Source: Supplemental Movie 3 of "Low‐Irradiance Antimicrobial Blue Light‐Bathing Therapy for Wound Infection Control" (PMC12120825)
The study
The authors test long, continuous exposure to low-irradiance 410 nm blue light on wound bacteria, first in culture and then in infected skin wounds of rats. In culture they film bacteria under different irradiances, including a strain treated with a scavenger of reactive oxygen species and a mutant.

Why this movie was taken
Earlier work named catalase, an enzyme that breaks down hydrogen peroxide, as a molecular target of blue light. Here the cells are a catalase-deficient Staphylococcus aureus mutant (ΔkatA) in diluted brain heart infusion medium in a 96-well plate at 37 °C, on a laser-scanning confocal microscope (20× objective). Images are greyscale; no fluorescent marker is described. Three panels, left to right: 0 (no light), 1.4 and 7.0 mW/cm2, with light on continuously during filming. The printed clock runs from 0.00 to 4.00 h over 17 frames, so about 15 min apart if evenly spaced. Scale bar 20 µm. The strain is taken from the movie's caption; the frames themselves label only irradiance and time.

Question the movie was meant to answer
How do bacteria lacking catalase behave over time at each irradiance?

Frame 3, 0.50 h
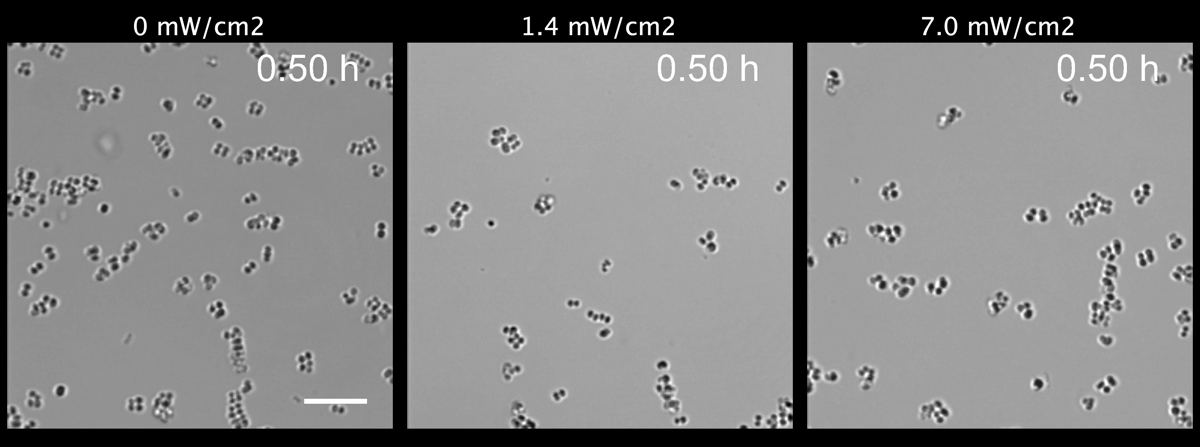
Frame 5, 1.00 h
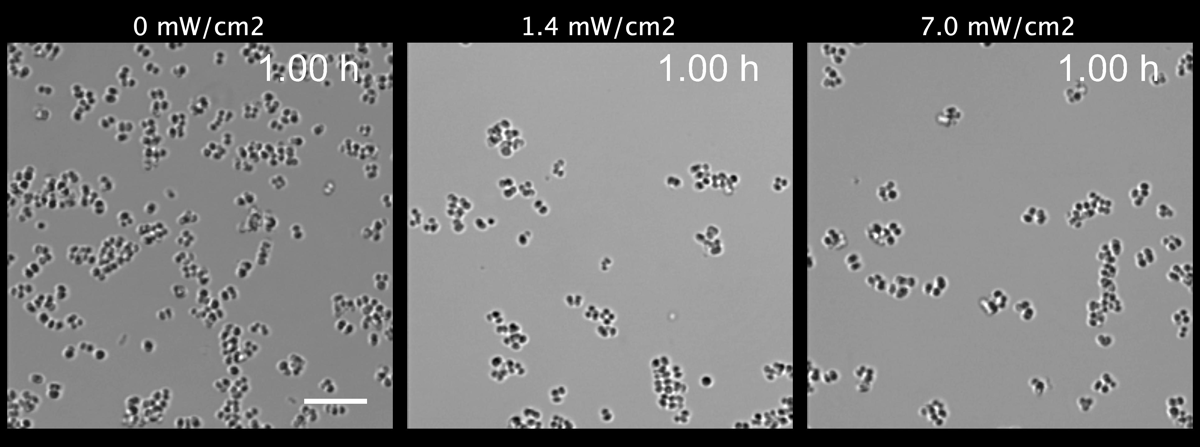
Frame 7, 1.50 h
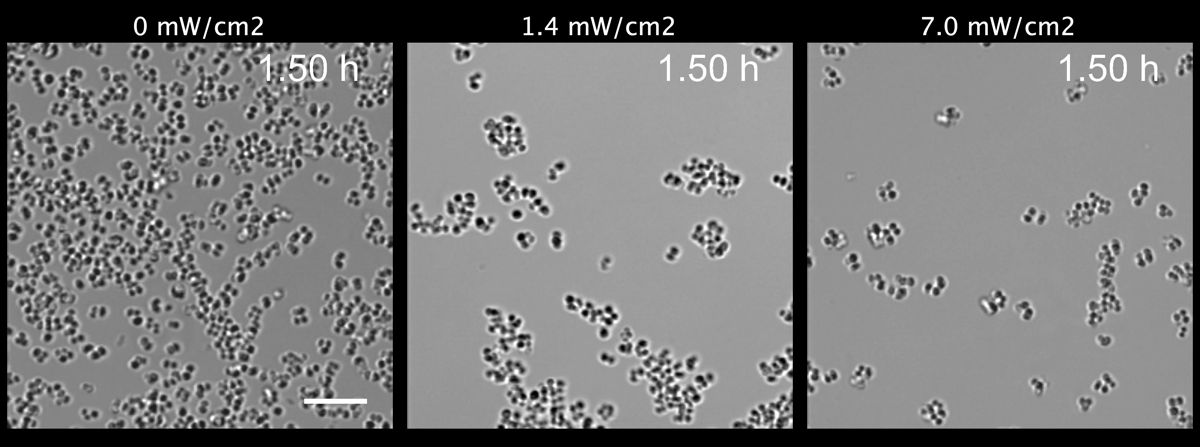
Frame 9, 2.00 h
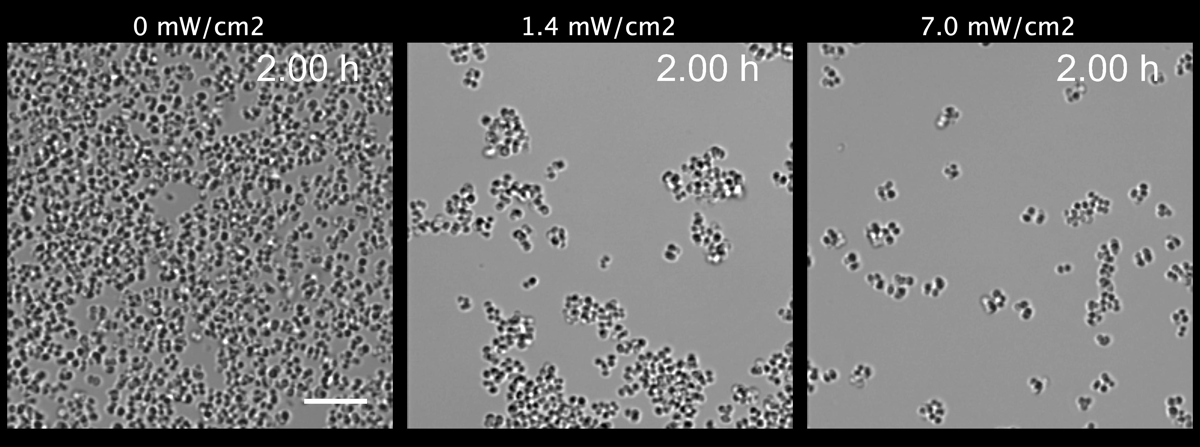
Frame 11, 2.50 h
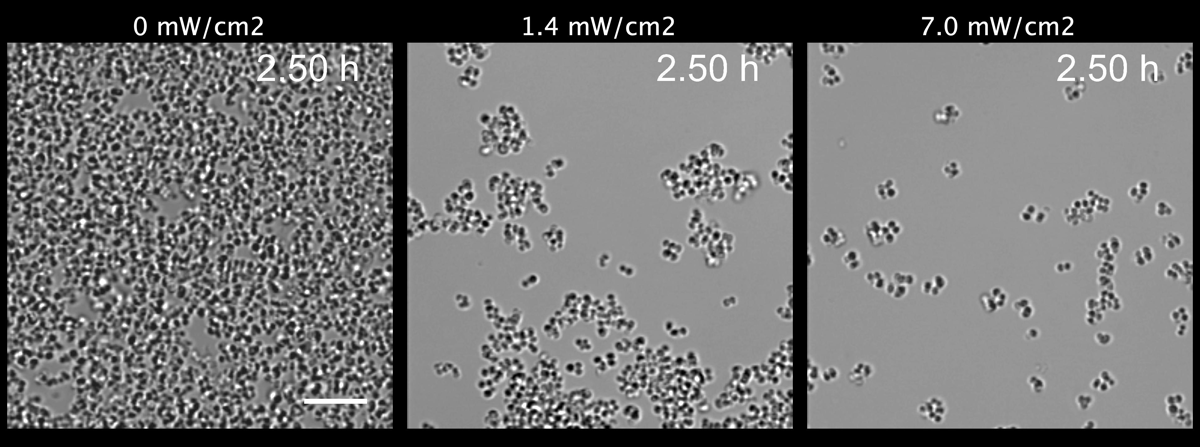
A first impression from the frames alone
Settled clusters stop almost together, at similar total light dose despite a fivefold difference in irradiance. In the frames, the clusters at 7.0 stop gaining cells and area by 0.75 h. Most isolated clusters at 1.4 slow after 2.25 h and have stopped by 2.75 h, although they differ in size and age. From irradiance and clock, this is about 12.6-19 J/cm2 and 11-14 J/cm2. Independent damage inside each cell should give scattered stopping times. A near-common stop could instead mean a shared extracellular oxidant crosses a threshold, such as hydrogen peroxide made by light acting on the medium, which katA mutants clear poorly. The movie cannot separate this from intracellular porphyrin damage, and there is one field per condition.

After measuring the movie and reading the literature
Catalase-less bacteria stop at similar light dose
In one film per condition, Staphylococcus cells lacking catalase stopped growing after about 0.5-0.75 h in stronger blue light and mostly by about 2.75 h in light five times weaker, roughly the same total light, but where the harm builds up (liquid or cell) was not tested.

First, what is missing. The tests that would identify the cause (pre-lit medium, added catalase, peroxide measurement, more irradiances, a second field) cannot be run from these films. There is one delta-katA field per irradiance. So the stop times are seen; the mechanism is not.

Bacteria without catalase destroy hydrogen peroxide poorly. If weak blue light slowly makes oxidants, they might grow until a fixed total exposure and then stop. At 7.0 mW/cm2, 10 of 10 boxed clusters are near final area by 0.75 h and flat or slightly shrinking afterwards. At 1.4 mW/cm2 total area rises to 2.75 h and then stays flat to 4 h. Four of four isolated groups show no clear growth after that. By frame correlation 4 of 9 boxes freeze from 2.75 h, one from 3.0 h, and four do not freeze cleanly. The doses are 12.6-18.9 and about 12.6-15.1 J/cm2, equal only within about 1.5-fold.

Several measurements narrow the claim. Growth at 1.4 already slows near 1.5 h. One pair never divides, and a pair and a triplet settled by 2.0 h do not divide while neighbours grow. Static objects support a real change at 2.75 h, but they too lose correlation in some later frames.

MRSA, which has catalase, gives mixed evidence. At 7.0, 6 of 8 clusters are static from 0.75 h, so this stop needs no catalase defect. At 2.8, 5 of 11 stop by 1.75 h while 4 of 11 keep changing in the same liquid. At 1.4, 0 of 12 stop by 22.7 J/cm2. With DMTU neither lit panel stops. A fixed stop dose therefore fails in MRSA. Harm that accumulates with dose is the best reading for the mutant, about 60%. Whether it sits in the medium or in cells cannot be told: narrow stopping does not require a shared poison (inference). Coincidence or beam error remains possible, about 25%. Exhausted medium is unlikely, since four other panels pass the same coverage.

The paper reports the 7.0 halt and comparable efficacy in both strains. Fig. 1j ends the 1.4 curve near 2.75 h, so the filmed plateau is not plotted.

The nearest opened paper shows growth loss set by cumulative light dose in yeast; thresholds for violet-light arrest are known in bacteria. This is a new case of a known kind. A lead remains: at 1.4 the mutant starts fast and stops, while MRSA starts slowly and escapes. Unverified strain background and different starting growth leave catalase's role untested.

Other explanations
A. Shared extracellular oxidant, e.g. peroxide from lit medium (about 25%). For: near-common field-level stop; late-settled cells already non-dividing; DMTU effect; lit riboflavin medium makes peroxide (PMC7013916; 340-410 nm, other medium). Against: catalase-positive MRSA also stops early at 7.0; in the 2.8 MRSA field clusters in the same liquid differ (5 of 11 stop early, 4 of 11 go on), including two neighbouring tetrads of which one grows. That evidence is in MRSA, where catalase could act locally, so it does not exclude A in the mutant.

B. Damage inside each cell, porphyrins or other chromophores (about 35%). For: paper's own suggestion; many-hit damage under equal light can also give a narrow stop (inference), so the first reader's scatter argument is weak; cluster averages hide single cells. Not tested here.

A and B are the two forms of the best explanation.

C. Nutrient or oxygen exhaustion at 1.4 (about 8%). Against: dark delta-katA (99.9%), MRSA at 1.4 (81%), DMTU at 2.8 (86%) and 7.0 (47%) pass the 45% coverage at which the mutant stops; 7.0 stops at 14%. Well-wide density is unknown.

D. Coincidence of two single fields, or uneven or mis-set beam, or clock not equal to light-on time (about 25%). The 2.8 MRSA field grows at its upper right and stops elsewhere.

E. Other, including focus or segmentation effects (about 7%): static objects argue against focus for the 2.75 h step, but correlation is noisy later.

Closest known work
Nearest opened: PMC7718758 (passages). In yeast, growth-rate loss is set by cumulative light dose, largely independent of intensity and interval, with a threshold. Left as new: two-irradiance dose match of complete arrest in an S. aureus catalase mutant at 410 nm.
PMC7193368 (passages): violet/blue light arrests B. subtilis, E. coli and Caulobacter in time-lapse, with a threshold for violet; no S. aureus, no catalase mutant seen in passages.
PMC9220836 (passages): 410 nm inactivates catalase (about 50% of bovine enzyme at 15 J/cm2); S. aureus delta-katA more sensitive to added peroxide; killing assays.
PMC7013916 (passages): lit riboflavin medium makes toxic peroxide, relieved by catalase; fibroblasts.
PMC6974518 (passages): S. aureus in platelets decontaminated at lower dose when irradiance was lower, so equal-dose does not hold for killing.
PMC10101057 (one passage): 410 nm at 38.2 mW/cm2; no irradiance comparison there.
PMC11111507 (abstract opening only): low-irradiance 405 nm efficiency; not opened, may be close.

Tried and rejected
Dark-spot counting of cells failed (thousands of false minima); no true cell counts were made, area and correlation stand in. Focus as sole cause of the 2.75 h step: rejected by four static objects. Nutrient limit: unlikely. Mutant-specific stop at 7.0: rejected, 6 of 8 MRSA clusters also static from 0.75 h. Universal synchrony: rejected. Scattered stops are visible by the same measure in MRSA 2.8, but 4 of 9 mutant boxes at 1.4 are unresolved, so a tighter spread in the mutant is not established. No paper found on pre-lit broth arresting catalase mutants.

